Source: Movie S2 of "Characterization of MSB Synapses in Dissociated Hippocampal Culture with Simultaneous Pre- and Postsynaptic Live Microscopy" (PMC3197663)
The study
The authors grow dissociated hippocampal neurons from E18.5 rat embryos and use live confocal microscopy to follow multisynaptic boutons (MSBs, single presynaptic boutons in contact with more than one postsynaptic partner) and the dendritic spines that touch them. Spines on single-synapse boutons are filmed for comparison.

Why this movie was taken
It is an example of one MSB and its pair of spines on the same dendrite, in untreated culture (14 to 25 days in vitro when imaging began). Two sets of neurons were transfected separately and plated together: one carries GFP, which fills the dendrite and its spines (green); the other carries VAMP2-DsRed, which labels presynaptic boutons (red). Arrow and arrowhead mark the two spines of the pair. Single panel; each frame is a projection of a confocal z-stack, taken every hour, with a printed clock from 0 h to 15 h. Scale bar 5 µm.

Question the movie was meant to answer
How do the two spines that contact the same bouton behave over many hours, in size, shape and contact with the bouton?

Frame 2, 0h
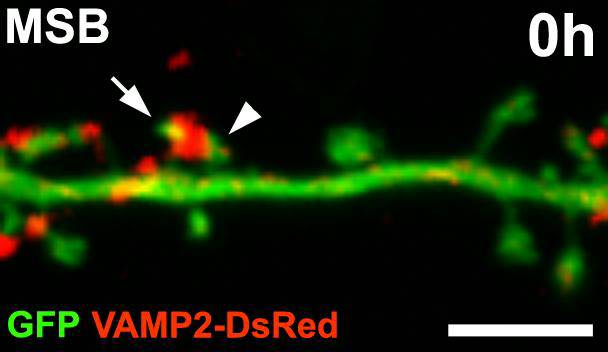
A hippocampal dendrite carries spines, small actin-rich protrusions that each usually receive one excitatory input. Here one axonal bouton serves two spines of the same dendrite, so both should sense glutamate from a shared vesicle pool, while each has its own postsynaptic density, receptors and actin. VAMP2-DsRed reports the bouton's synaptic vesicles; GFP fills the dendrite, so spine signal reports volume and shape, not synaptic strength. The hourly series asks whether a shared partner makes the two spines change together, or whether each grows, shrinks and holds contact on its own terms.

At the start, the bouton holds a large vesicle cluster, roughly 1.5 µm across, sitting just off the shaft. The arrow spine presses a compact, bright head against one flank, where GFP and VAMP2 overlap. The arrowhead spine lies along the opposite flank and reaches toward the shaft; it is dimmer but spreads over a similar area (each about 0.6 µm²) and holds about as much total GFP, so the pair starts out similar in apparent volume. Both appear to touch the bouton, though a projection cannot prove a synapse, and their necks are barely resolved. Neighbouring spines range from broad-headed to long-necked. Several lack a labelled partner, probably because untransfected axons contact them. The dendrite is smooth and unbeaded, suggesting a healthy cell.

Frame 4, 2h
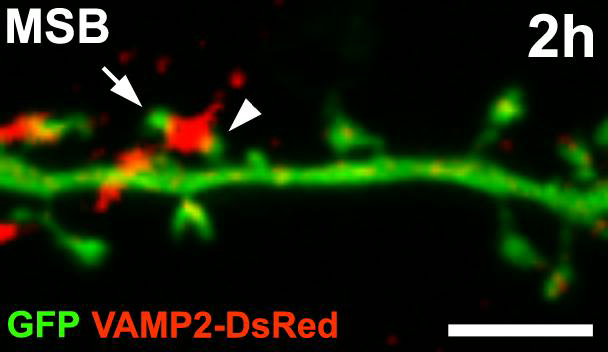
Both spines keep their grip on the shared bouton while actin turnover probably remodels their heads. The arrow spine swells at 1 h and overlaps the VAMP2 cluster broadly, then by 2 h shrinks part way back to a round head bulging away from it, still touching at one edge. The arrowhead spine holds its size at 1 h and is slightly smaller by 2 h, so the pair is not changing in step, though overlap in a projection also shifts if the spine or bouton tilts.

The bouton's vesicle cluster shrinks by about a third at 1 h and by 2 h is larger than at the start, with a thin VAMP2 strand reaching toward a separate punctum. As the bouton thins at 1 h, a second VAMP2 cluster crossing the shaft enlarges and stretches almost to the bouton's edge; by 2 h it has drawn back and is breaking up. Vesicles may be shuttling between the two along one axon, but the axon is unlabelled.

Neighbouring spines change at least as much: one across the shaft enlarges and then forks, another draws out a long neck, and a stub emerges beside the pair. Motility is therefore general along this dendrite, not peculiar to the shared bouton.

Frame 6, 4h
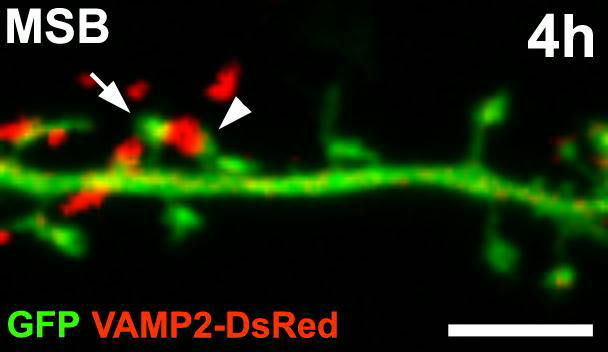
The two spines move apart in size: from 2 to 4 h the arrow spine's GFP rises by more than half, while the arrowhead spine's falls by about a quarter, although they share a bouton. The arrow spine, which had bulged away, overlaps the bouton's edge again with a fuller head, and a faint neck links it to the shaft. The arrowhead spine thins to a narrow, dim strip on the opposite flank, still touching.

The bouton appears to give up part of its vesicle pool without losing either partner. By 3 h its VAMP2 cluster has narrowed into a bar spanning the gap between the two spines and the strand is gone; by 4 h it is rounder but still smaller than at 2 h. The separate cluster beyond it has grown, which fits vesicles shared along the axon, although the series cannot trace them from one to the other.

Nearby, the forked spine gathers into a single head, probably by actin reorganisation, and the stub lengthens into a head leaning along the shaft. A spine farther along puts out a filopodium-like tip about 2 µm long at 3 h and keeps it at 4 h, whereas another thin protrusion beyond it appears at 3 h and is gone by 4 h.

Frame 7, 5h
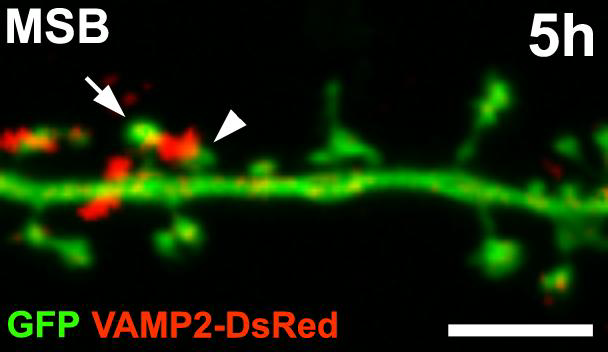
Both spines still hold the shared bouton while the vesicle pool around them stays mobile. The separate VAMP2 cluster that had grown by 4 h is gone, leaving only faint puncta farther off. The bouton has not visibly gained in return; its cluster is slightly smaller and notched, with a horn pointing away from the shaft. Those vesicles therefore probably moved on along the axon or dispersed, although the axon leaving the imaged volume is also possible.

The arrow spine rounds into a brighter, more compact head, touching the bouton at one edge as it did at 2 h. The arrowhead spine, until now a thin strip, swells to a fuller wedge against its flank, with about half as much GFP again. Its overlap with VAMP2 grows at the same time, so the change is probably real, perhaps local actin-driven swelling, although a tilt could spread it out in the projection.

Across the shaft, the once-forked spine splits into two lobes again, so this remodelling is reversible. The leaning stub beside the pair seems to have pulled back to a squat bump.

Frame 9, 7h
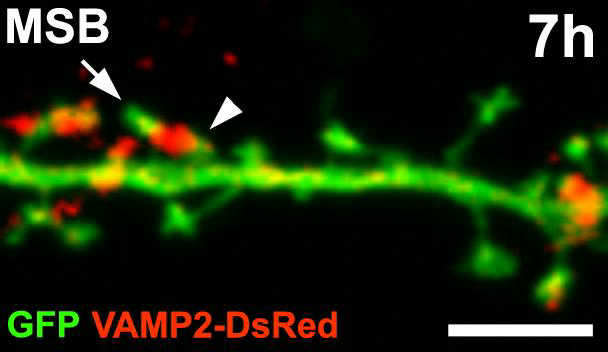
The two spines keep touching the shared bouton but continue to reshape separately, which gives no sign that the common vesicle pool sets their form. The arrow spine's round head becomes a curved cup at 6 h and a slim rod by 7 h, its near end still overlapping the VAMP2 edge and its far end pointing away. Actin is probably rearranging within the head while adhesion holds the contact, though a tilt could also make it look elongated. The arrowhead spine stands upright at 6 h and broadens by 7 h; it keeps the size it gained by 5 h, but more of it now lies over the VAMP2 cluster, so its contact seems to widen.

The bouton's cluster fills out at 6 h and flattens into an oval of similar area by 7 h. Elsewhere, a large VAMP2 cluster appears beside the far dendrite, probably vesicles accumulating there or an axon moving in.

The neighbouring stub sinks into the shaft at 6 h and re-emerges with a head by 7 h. Across the shaft, a thin process about 2 µm long now slants between the spine opposite the pair and the dendrite, and the spine with a filopodium-like tip loses most of it. Spines without a labelled partner therefore remodel at least as strongly.

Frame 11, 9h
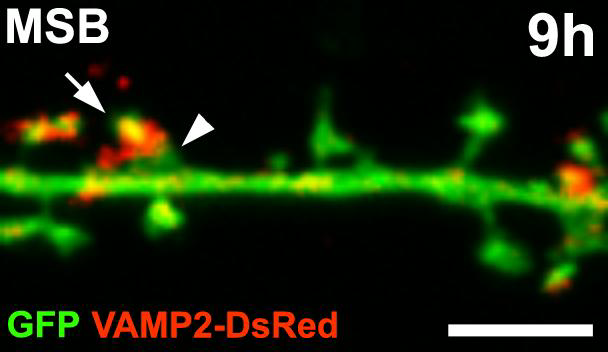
The arrow spine draws back against the shared bouton, reversing its stretched form. By 8 h the slim rod is shorter and thicker, and by 9 h its compact head lies largely over the VAMP2 cluster. Actin contraction could pull the head in while adhesion holds, though rotation of spine or bouton could also deepen the overlap. The arrowhead spine changes differently: it narrows to an upright strip at 8 h, then spreads by 9 h into a broad, dim wedge joining bouton and shaft, its largest so far, although the arrow spine's neck may add to that wedge in the projection.

The bouton sends out a VAMP2 horn at 8 h and withdraws it by 9 h, when a VAMP2 bridge links it to the cluster crossing the shaft. The two may be varicosities of one axon exchanging vesicles, but overlapping axons could look the same.

Across the shaft, the spine opposite the pair loses its long slanting process by 8 h and rounds up. VAMP2-channel signal in its head is no stronger than in bare shaft of equal GFP brightness, so it is probably spill-over rather than a contact. The stub shrinks to a faint knob, while another spine regrows its filopodium-like tip.

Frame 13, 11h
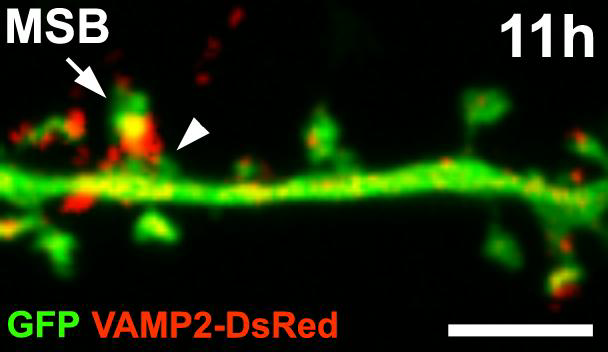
The arrow spine enlarges strongly while the arrowhead spine collapses, the sharpest divergence of the pair so far. By 10 h the arrow spine's compact head becomes a slanting rod along the bouton's flank. By 11 h it has a strongly overlapping base and a dimmer, lobed extension beyond the bouton, with a VAMP2 punctum at its tip. Its GFP roughly doubles from 9 to 11 h, far more than the dendrite's general brightening, so it has probably gained volume as well as length; actin-driven protrusion from an anchored head would explain this, with tilt contributing. The arrowhead spine shrinks at 10 h to a small, dim patch with almost no VAMP2 overlap: its body sits up to about 0.2 µm from the cluster, too small a gap to prove detachment. By 11 h it regains a modest wedge that meets the bouton again.

The VAMP2 bridge breaks at 10 h, leaving a separate clump, and by 11 h only small pieces lie at the bouton's base, while the bouton keeps its main cluster. A line of puncta at 11 h probably marks vesicle packets along an unlabelled axon. The large cluster beside the far dendrite is largely gone already by 10 h.

Elsewhere, the spine with the filopodium-like tip draws most of it in and rounds up.

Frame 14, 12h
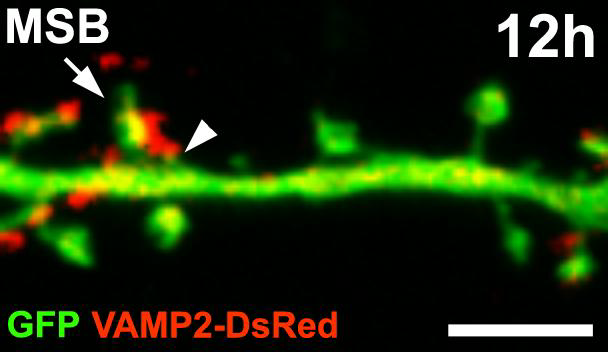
The arrow spine stays attached while its contact is reshaped from a broad overlap into a side-by-side seam. Its strongly overlapping base and lobed extension become a slim, upright process, with the GFP-VAMP2 overlap now a narrow strip along the bouton's flank. It gives back a little of the volume it had gained. Actin probably redistributes within the head while adhesion holds, although a turn of spine or bouton could also unmask the interface. The VAMP2 punctum at its tip is gone, so it was probably a passing vesicle packet.

The bouton's cluster becomes a notched, slanting band whose lower end reaches toward the arrowhead spine. That spine shrinks again to a small, dim patch, but the band's end overlaps its top, so a slight apparent contact remains.

The line of puncta has gone and two others lie beyond the arrow spine, consistent with mobile vesicle packets. The spine that had rounded up farther along regains a short pointed tip, so this protrusion is repeatedly built and withdrawn.

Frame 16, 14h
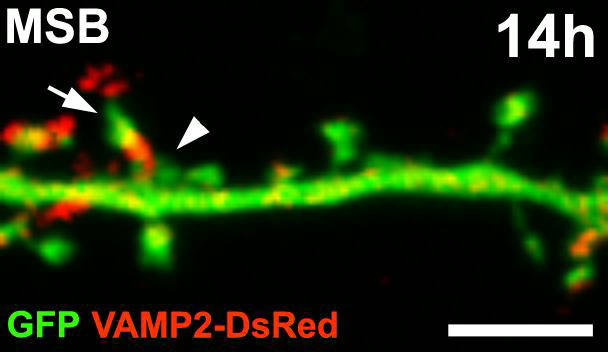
The bouton loses much of its visible vesicle cluster while the arrow spine stays attached. VAMP2 compacts into an oval by 13 h, about a third smaller than at 12 h, and into a slim, curved band by 14 h. A larger group of clumps gathers beyond the arrow spine's tip only at 14 h, after most of the loss, so a direct transfer between them is possible but untraced; a bouton turned edge-on would also look thinner.

The arrow spine fills into a broad head at 13 h, its base joining the shaft, then stretches into a slanting wedge whose inner end overlaps the band. The arrowhead spine regrows as a nub at 13 h and spreads into a somewhat larger, dim mound by 14 h, yet it barely overlaps VAMP2 in either hour. Its body lies up to about 0.2 µm from the cluster, close to what the microscope can resolve, so its contact looks weaker but loss is not shown.

Beside it, the faint knob shoots out a filopodium-like process by 13 h that becomes a squat head leaning toward the pair by 14 h. Across the shaft, a spine extends and withdraws a tail. Such rapid reversals probably reflect actin assembly and disassembly.

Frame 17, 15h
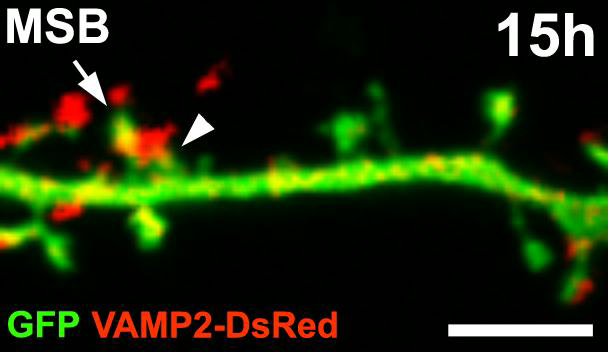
The bouton regains a broad vesicle cluster, about twice its area at 14 h, with both spines apparently attached, so its thinning was reversible. VAMP2 now fills the gap between the spines and sends out a short horn. Near the arrow spine there is now a small punctum at its tip and a larger cluster farther along. These are together no smaller than the clumps of 14 h, so the refilling need not have come from there; a bouton turning back to face the camera would also look fuller.

The arrow spine shortens into a compact, upright head overlapping one flank, and still holds clearly more GFP than at the start. The arrowhead spine, still dim, rises as a wedge from the shaft and clearly overlaps the bouton's lower edge, so the weaker contact at 13 and 14 h did not lead to lasting loss.

The neighbouring squat head shrinks to a thin stub, while a long filopodium-like process appears farther along and a thin-necked spine across the shaft gains a rounder head. Over 15 h, then, the pair ends with its shared partner while each spine has remodelled largely on its own terms, probably through local actin turnover.

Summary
A dendritic spine is shaped by actin that constantly assembles and disassembles, while adhesion can hold it to a bouton whose vesicles also move. Here two spines of one dendrite flank a single VAMP2-labelled bouton from 0 to 15 h. They start with similar total GFP, then diverge. The arrow spine cycles through shapes (a rounded head bulging away at 2 h, a rod at 7 h, a compact head over the bouton at 9 h, a lobed extension at 11 h, a wedge at 14 h) and enlarges, peaking at 11 h with more than three times its starting GFP, against about 1.5 times for the dendrite in view. The arrowhead spine thins until 4 h, swells from 5 h to a maximum at 9 h, collapses from 10 to 13 h and regrows by 15 h. The bouton's vesicle cluster dips at 1 h, again more mildly at 3 to 5 h, and most at 13 to 14 h, recovering each time, while nearby clusters come and go. Neighbouring spines without a steady labelled partner remodel as strongly, so motility is general along this dendrite; spontaneous fluctuation of spine size and shape is well known (PMC7889935). Actin and adhesion are inferred, since neither was labelled.

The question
The movie answers partly. Both spines persist and end in apparent contact, yet their size and shape fluctuate, often in opposite directions. The clearest intervals are 2 to 4 h, when the arrow spine grows as its partner thins, and 9 to 11 h, when its GFP roughly doubles while the arrowhead spine shrinks and only partly regrows. The arrow spine overlaps VAMP2 at every hour. The arrowhead contact is marginal at 10, 13 and 14 h, when overlap almost vanishes and a gap of up to about 0.2 µm, near the resolution limit, opens; it is restored by 11 and 15 h. In the companion movie of single-synapse boutons, spines also fork and regather beside their boutons, so such motility is not special to a shared bouton. Projection overlap cannot prove a synapse, tilt can mimic reshaping, and one pair cannot show what is typical.

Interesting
1. The bouton's vesicle cluster shrinks and refills. At 1 h the cluster crossing the shaft grows and stretches almost to the thinned bouton, and at 9 h a VAMP2 bridge links the two. Neighbouring boutons in hippocampal cultures do exchange mobile vesicle packets (PMC2908741). Confidence that it happens here is low to moderate, because the axon is unlabelled and VAMP2-DsRed can also mark non-vesicular membrane. Photoactivatable synaptophysin with an axon fill would trace exchange.

2. The two spines diverge from equal total GFP despite the shared bouton. In mouse CA1, spines on one multisynaptic bouton were more alike in volume than neighbouring spines on single boutons (PMC10695768), though those spines belonged to different dendrites. Here local postsynaptic history may outweigh the shared supply. Confidence in the divergence is moderate, since GFP saturates in the arrow spine and tilt and necks blur the outlines; the cause is a guess. PSD-95 labelling with glutamate imaging at each spine would test it.

3. One spine without a steady labelled partner repeatedly grows and loses a filopodium-like tip (long at 3 to 5 h and 9 h, short at 12 h, absent at 13 and 14 h). It may be sampling for axons. Confidence in the recurrence is fairly high, but low in its purpose, since unlabelled axons are invisible and faint VAMP2-channel signal in bright GFP structures is probably spill-over. Labelling all axons and imaging actin every minute would show whether tips meet boutons.

